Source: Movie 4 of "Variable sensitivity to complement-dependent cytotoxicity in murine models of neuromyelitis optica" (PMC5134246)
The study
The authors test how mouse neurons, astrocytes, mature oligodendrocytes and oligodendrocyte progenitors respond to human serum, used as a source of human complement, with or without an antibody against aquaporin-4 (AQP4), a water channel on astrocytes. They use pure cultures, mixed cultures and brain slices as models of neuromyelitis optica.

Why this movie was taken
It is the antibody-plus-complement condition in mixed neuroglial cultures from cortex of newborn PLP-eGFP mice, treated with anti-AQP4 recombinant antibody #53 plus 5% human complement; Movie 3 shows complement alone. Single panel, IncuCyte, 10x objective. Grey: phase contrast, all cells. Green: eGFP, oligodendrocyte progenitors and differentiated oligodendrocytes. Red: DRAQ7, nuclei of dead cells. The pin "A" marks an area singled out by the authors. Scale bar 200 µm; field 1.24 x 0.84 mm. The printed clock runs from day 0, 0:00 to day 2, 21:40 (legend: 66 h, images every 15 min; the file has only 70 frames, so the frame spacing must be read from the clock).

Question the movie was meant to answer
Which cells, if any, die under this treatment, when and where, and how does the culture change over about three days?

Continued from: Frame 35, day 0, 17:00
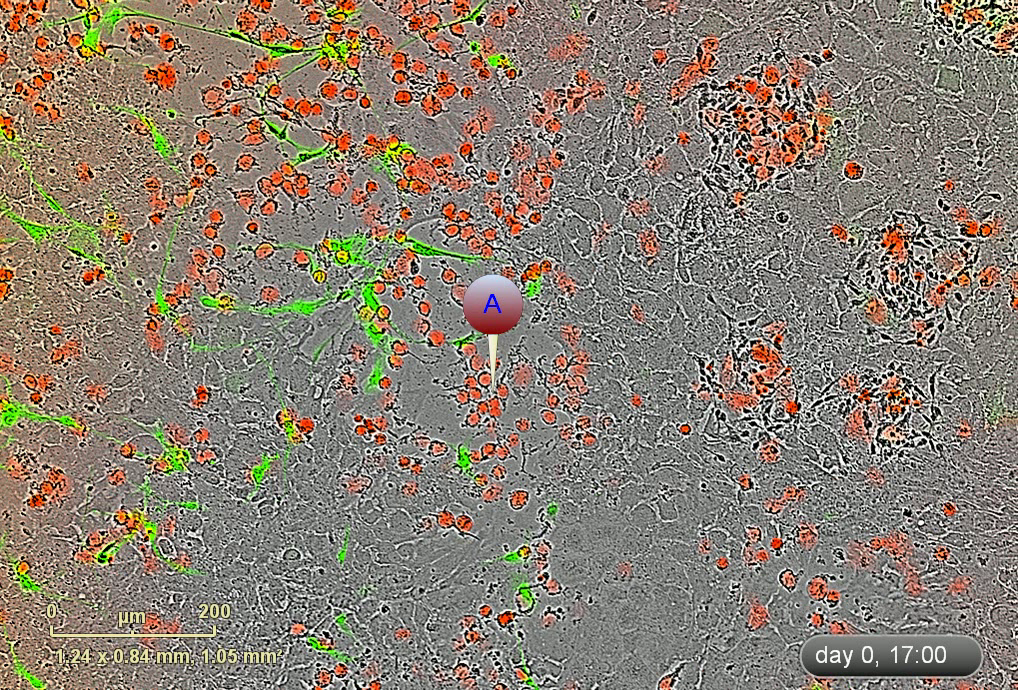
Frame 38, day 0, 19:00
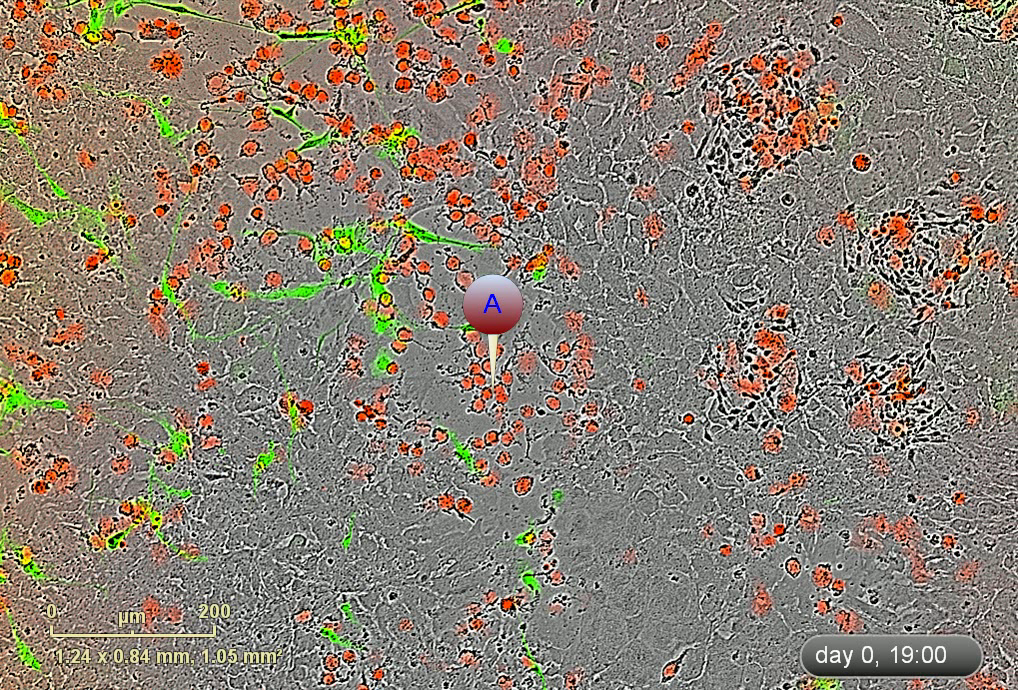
The oligodendrocyte-lineage cells keep remodelling, and one contact in the group beside A breaks. The lower end of the hanging eGFP profile stays linked through 17:30, parts from the eGFP above by 18:00, and is a compact, rounded body beside a DRAQ7-positive nucleus by 19:00. This could be a cell withdrawing its process, a severed fragment or early stress; bright eGFP argues against completed lysis. My earlier reading that its connection held no longer applies.

The cell below A resumes activity. Its star lengthens by 17:30, sends a thin process away from the corpses by 18:00, and is a slender spindle at 19:00, only about 10–15 µm from its former place relative to nearby nuclei. This fits more progenitor-like probing than sustained travel.

Lysis in the flat bed remains nearly stalled, whereas the upper clump gathers more tightly and seems to gain a few DRAQ7-positive nuclei, modestly reviving slow death there, although compaction could also make existing corpses more conspicuous.

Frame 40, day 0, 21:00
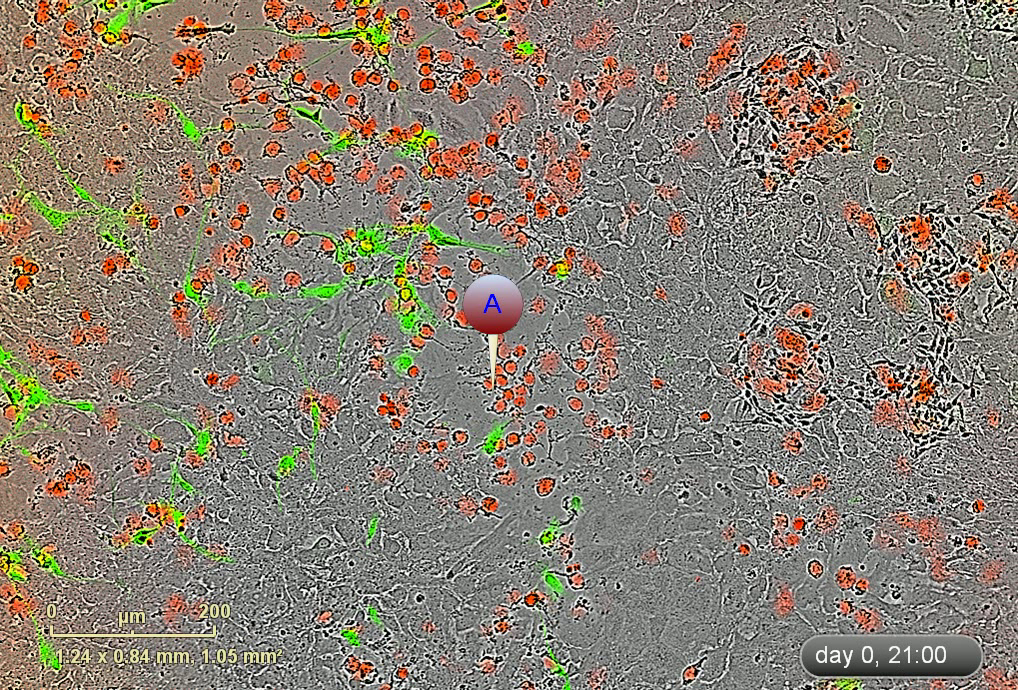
The oligodendrocyte-lineage cells continue to remodel, with little new lysis around them. The cell just below A folds its slender spindle into a compact star by 20:00. By 21:00 it is a short, slanting body with the opposite tilt, roughly 20 µm nearer the pin-side corpses once the field's 25 µm sideways shift is discounted. It has therefore repolarised again, which fits a progenitor probing back and forth better than directed migration.

The rounded body that separated at 19:00 keeps its eGFP beside the same dead nucleus, so it has not visibly lysed, though whether it is a whole cell or a fragment remains unclear. The profile above it broadens on the side facing A. By contrast, the small eGFP profile above and right of A shrinks onto a DRAQ7-positive nucleus, possibly a delayed death.

The flat bed's dead nuclei keep their neighbours. Slender phase-dark profiles at the clump rims rearrange, so the clumps may include living cells gathering around corpses as well as collapsing ones.

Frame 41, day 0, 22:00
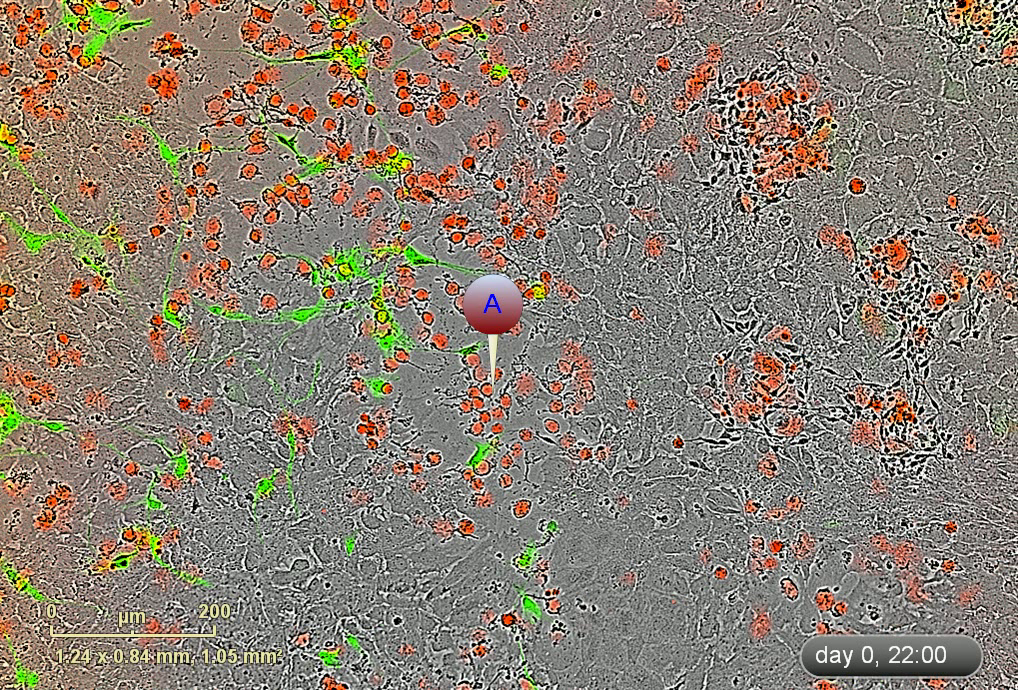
Lysis stays nearly stalled, and most surviving oligodendrocyte-lineage cells make only small adjustments. Once the field shift of about 35–40 µm is discounted, DRAQ7-positive nuclei keep their neighbours around A and across the flat bed, with no convincing new deaths.

The most informative cell is the rounded eGFP body that separated from the hanging profile. It stays beside the same dead nucleus but becomes more angular, with short projections. Renewed spreading favours a small living cell that had withdrawn its contact over an inert fragment, although one frame is thin evidence. The cell just below A broadens and moves about 15 µm farther along the path it took since 20:00, so back-and-forth probing may be giving way to sustained travel.

The slender eGFP profile beside the pin, with a thin process toward the hanging group, was hidden at 21:00 and is not a new arrival. Its reappearance supports a contact persisting since 17:00. The small profile above and right of A keeps its eGFP over the DRAQ7-positive nucleus, leaving its suspected death unresolved.

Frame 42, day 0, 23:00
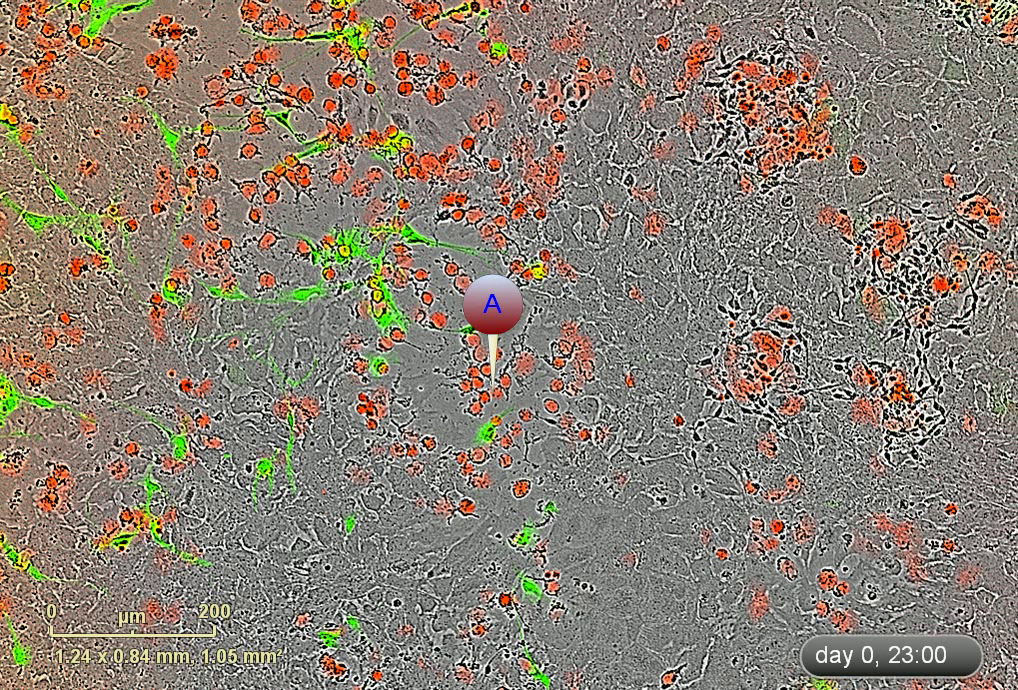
Lysis in the flat bed stays nearly stalled. The clumps also change little, though their DRAQ7-labelled area edges up. The slender phase-dark cells that had already fanned out from the two lower clumps keep their reach over this hour, bridging the gap between those clumps. A few phase-dark or phase-bright bodies appear among DRAQ7-positive nuclei above A. All lack eGFP and exclude the dye, so they are probably living, perhaps microglia handling corpses, although no marker shows this, and neurons or collapsing cells remain possible.

The rounded eGFP body that separated from the hanging profile loses its short projections and rounds up, now overlapping the DRAQ7-positive nucleus. This weakens my renewed-spreading reading: stress, death or contact with a corpse are all possible, though bright eGFP argues against completed lysis.

Other eGFP cells remodel normally. After discounting a 25 µm field shift, the cell just below A compacts, extends a thin process and moves less than 10 µm in the same direction as before. Above and left of A, a spindle becomes triangular.

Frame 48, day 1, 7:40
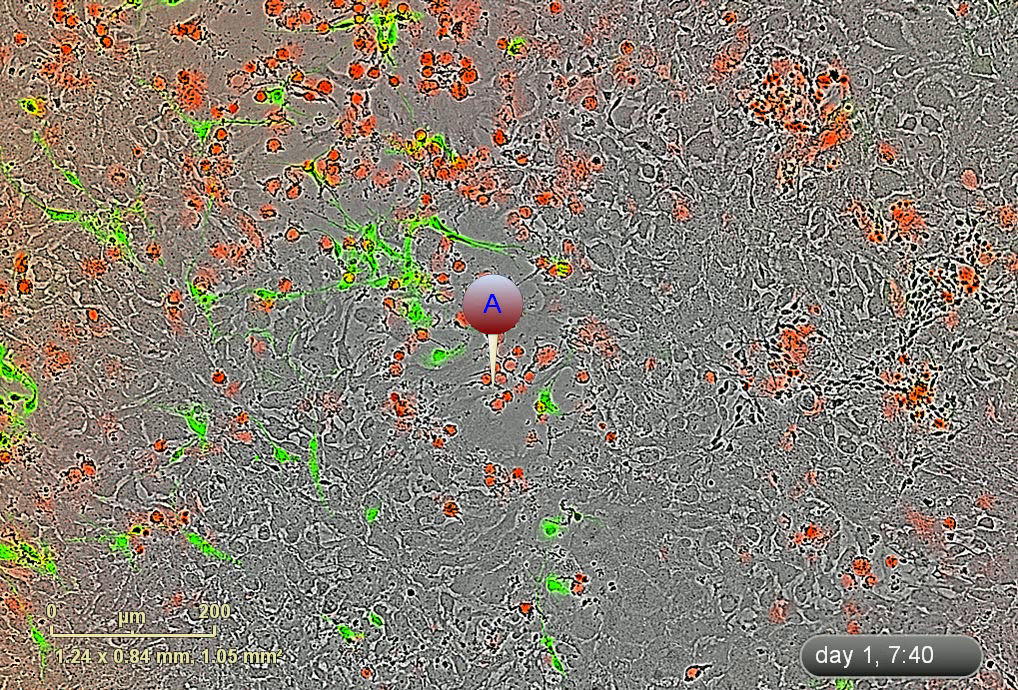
The culture moves from killing toward clearance. Few new DRAQ7-positive nuclei appear. Instead, about a quarter of the labelled nuclei go, corpses thin out below A and in the flat bed, and the labelled area of the upper clump shrinks clearly by 7:40. Beside A several corpses look hazy before they vanish, as if lifting out of focus, so dead cells are probably detaching into the medium. The slender phase-dark cells spread farther from the lower clumps into the surrounding bed and may be microglia removing corpses, but they carry no marker, and DNA breakdown would also lose the signal.

The stripped patch around A begins to refill: by 7:40 flat, faintly ridged, unlabelled cells extend into ground that was smooth.

The oligodendrocyte lineage persists and remodels. The rounded eGFP body I suspected of stress or death was alive: it spreads by 1:40, leaves its dead neighbour and crawls roughly 40 µm as a spindle. The cell just below A moves about 60 µm to the far side of the pin's corpses, mostly by 3:40. The group around the triangular cell grows a denser lattice of long processes, suggesting early maturation or renewed contacts. Their survival argues against strong delayed bystander killing here, unlike slices, where this antibody plus complement cost about half the progenitors by 24 h (PMC5366134).

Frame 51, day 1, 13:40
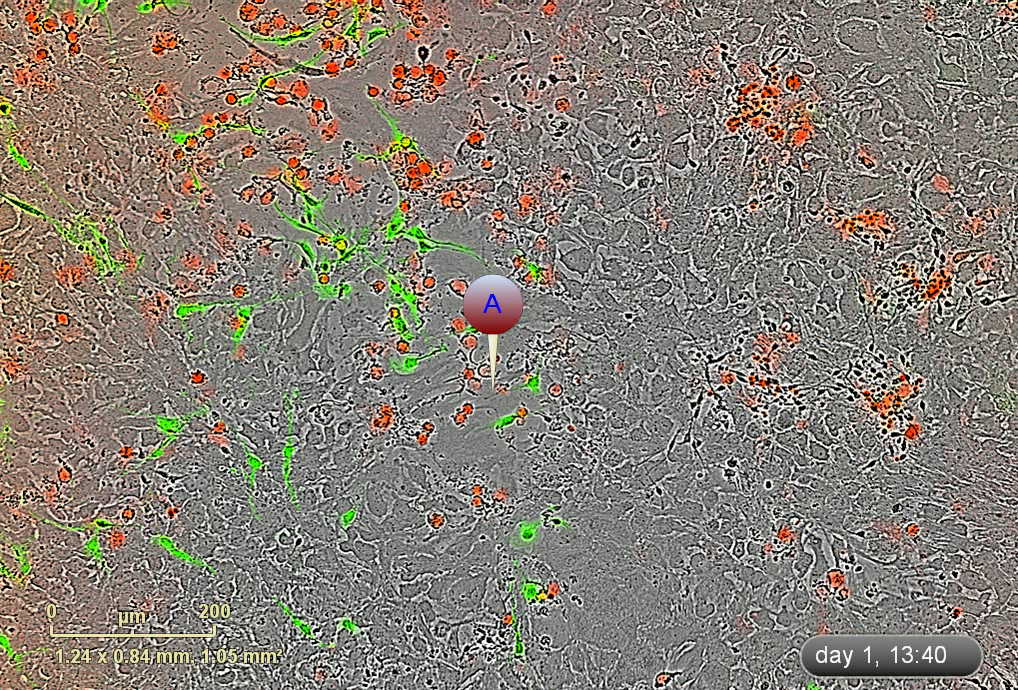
Clearance continues while the oligodendrocyte lineage stays alive and may be starting to divide. Below A, one compact eGFP cell overlapping a dead nucleus at 9:40 gives way by 11:40 to two smaller bodies about 40 µm apart, which are nearly 60 µm apart by 13:40. Each carries a little under half of the original eGFP area, and the cell had looked single for many hours, so division of a progenitor followed by dispersal is the likelier reading; a hidden neighbour stepping out would look similar, and two-hour sampling could miss mitosis.

Around the triangular cell, the lattice opens into more distinct cells with long processes, weakening my suggestion of early maturation. Farther below and left, several eGFP cells lengthen into slender spindles, more typical of progenitors exploring space.

DRAQ7-positive nuclei fall by about another third, most completely from the flat bed of the opposite half and around A, and granular, phase-dark bodies replace some above and right of A. Detachment, phagocytosis and DNA breakdown could all contribute. Flat unlabelled cells push farther into the stripped patch around A. The clumps tighten around compact, brightly labelled fragments, while many corpses persist above and left of A, so clearance is uneven. No new wave of lysis follows.

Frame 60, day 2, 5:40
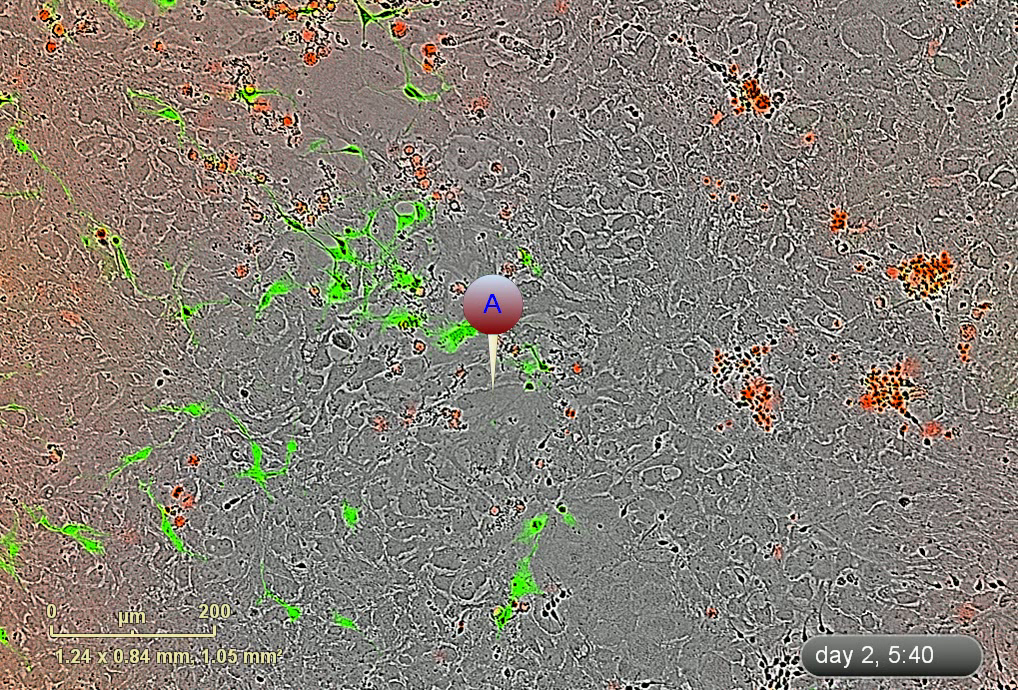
The culture moves deeper into clearance and partial recovery. DRAQ7-positive nuclei above and left of A disappear steadily, falling about fourfold, with no new wave of lysis. Flat unlabelled cells now cross the ground that was stripped around A, leaving only a smooth remnant below the pin, so spared cells are closing the gap by spreading, perhaps helped by division. Phagocytosis, detachment and DNA breakdown could each remove corpses. In the opposite half, the DRAQ7 signal packs into small phase-dark bodies in compact clumps, and the upper clump loses about two thirds of its labelled area. These may be phagocytes, probably microglia, loaded with dead nuclei, or clump cells that have themselves died.

The oligodendrocyte lineage survives and becomes more complex. The triangular cell's group rebuilds a branched lattice, clearest by 3:40, and beside A a compact cell spreads into a broad, fringed sheet by 23:40. Early differentiation is possible, but freed space or renewed contacts could also explain this. The two bodies below A approach to about 35 µm by 17:40 but remain two separate cells at least to 3:40, now with branched processes. Their lasting separateness keeps division plausible, although without the wide dispersal I suggested.

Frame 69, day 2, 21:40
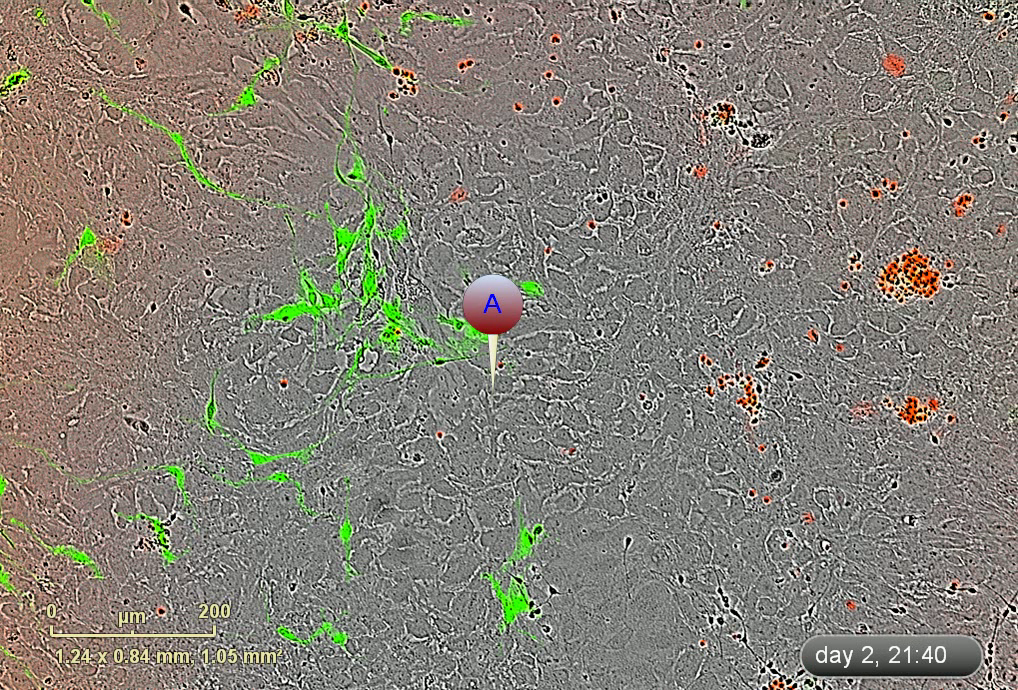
By the end the culture has largely cleared its dead, and its surviving oligodendrocyte lineage spreads over a nearly continuous unlabelled bed. Most DRAQ7-positive nuclei above and left of A fade gradually, with many gone by 15:40. Phagocytosis still probably contributes, but I gave detachment too little weight: between 16:53 and 17:40 the lower right-hand clump abruptly shrinks, while a labelled clump appears above A and is gone there by 21:40. This looks like loose debris shifted by medium movement, not new lysis.

The group around the triangular cell draws into a bundle of near-parallel processes by 15:40, then reopens with long processes reaching below it. Above and left, slender eGFP processes join into a line nearly 300 µm long, perhaps from several cells. Well below A, one cell broadens into a fringed sheet, hinting at differentiation. Most eGFP cells thus outlast the early eGFP-negative death, consistent with antibody-targeted astrocyte loss, though astrocytes were never marked and the bed's surviving cells remain unidentified.

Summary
Antibody #53 should bind astrocytic AQP4 and recruit complement, whose membrane attack pores lyse the cell and let DRAQ7 into its nucleus. At 0:00 the culture was a living bed carrying eGFP-positive oligodendrocyte-lineage cells. About 140 DRAQ7-positive nuclei appeared in the first hour and about 330 by 4:30; additions slowed and the count levelled near 375 after 7:30, as susceptible cells or active complement probably ran out. Around A the carpet itself was stripped by 4:30, leaving corpses on smooth ground. Lacy eGFP sheets disappeared early, whereas most process-bearing eGFP cells survived, changing shape and moving among the corpses. In the opposite half, small unlabelled cells, possibly microglia or neurons, crowded into clumps that kept gaining DRAQ7 signal through day 0; some reached out beyond the rims by 16:30. Clearance was evident by day 1, 7:40 and advanced through day 2, probably by detachment and phagocytosis, with DNA breakdown contributing. Meanwhile flat unlabelled cells spread back into the stripped area. By day 2, 21:40, eGFP cells with long processes lay on a nearly continuous bed with few dead nuclei outside remaining clumps.

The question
The movie answers partly. It clearly shows early, patchy lysis of eGFP-negative cells, densest around and above-left of A (0:00 to 4:30, nearly complete by 7:30), then little new lysis, gradual clearance (from about day 1, 1:40) and refilling of the stripped bed. Most progenitor-like eGFP cells survive, total eGFP area never falling by more than about a quarter, while lacy, probably mature oligodendrocytes are lost by 4:30; a few other eGFP cells may die later. In slices, by contrast, this antibody plus complement cost about half the progenitors by 24 h (PMC5366134). Astrocytes are the likely main victims, but they carry no marker, and the same antibody can kill neurons near dying astrocytes by bystander complement (PMC6198534). Movie 3 shows that complement alone also labels nuclei, at roughly a third to two fifths of this density by 3 to 11 h, so the antibody probably explains much of the excess but not every death. One field of each, without an antibody-only control, cannot settle the share.

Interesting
1. Lacy eGFP cells vanish while process-bearing ones persist. Maturation may raise sensitivity to complement itself, since eGFP area also falls by about half by 11 h with complement alone in Movie 3. I am moderately sure of the difference, less of the stage and cause. Stage markers, C5b-9 staining and purified cells at each stage, with C6-depleted serum as control, would test this.

2. The carpet is stripped around A yet persists in the opposite half, and flat cells later close the gap. Local AQP4 or astrocyte density may set where the bed is lost, and spared astrocytes may refill it. I am fairly sure of the loss and refilling, unsure of the cells. Live AQP4 labelling before attack, an astrocyte reporter and a division label would identify victims and refillers.

3. Small unlabelled cells crowd into clumps within about an hour, send out slender cells, and later hold compact DRAQ7 signal. They may be microglia collecting corpses, or neurons that draw together and slowly die. Medium movement also shifts debris, as on day 2 between 16:53 and 17:40. Microglial and neuronal reporters, microglial depletion and a phagocytosis block would separate these.

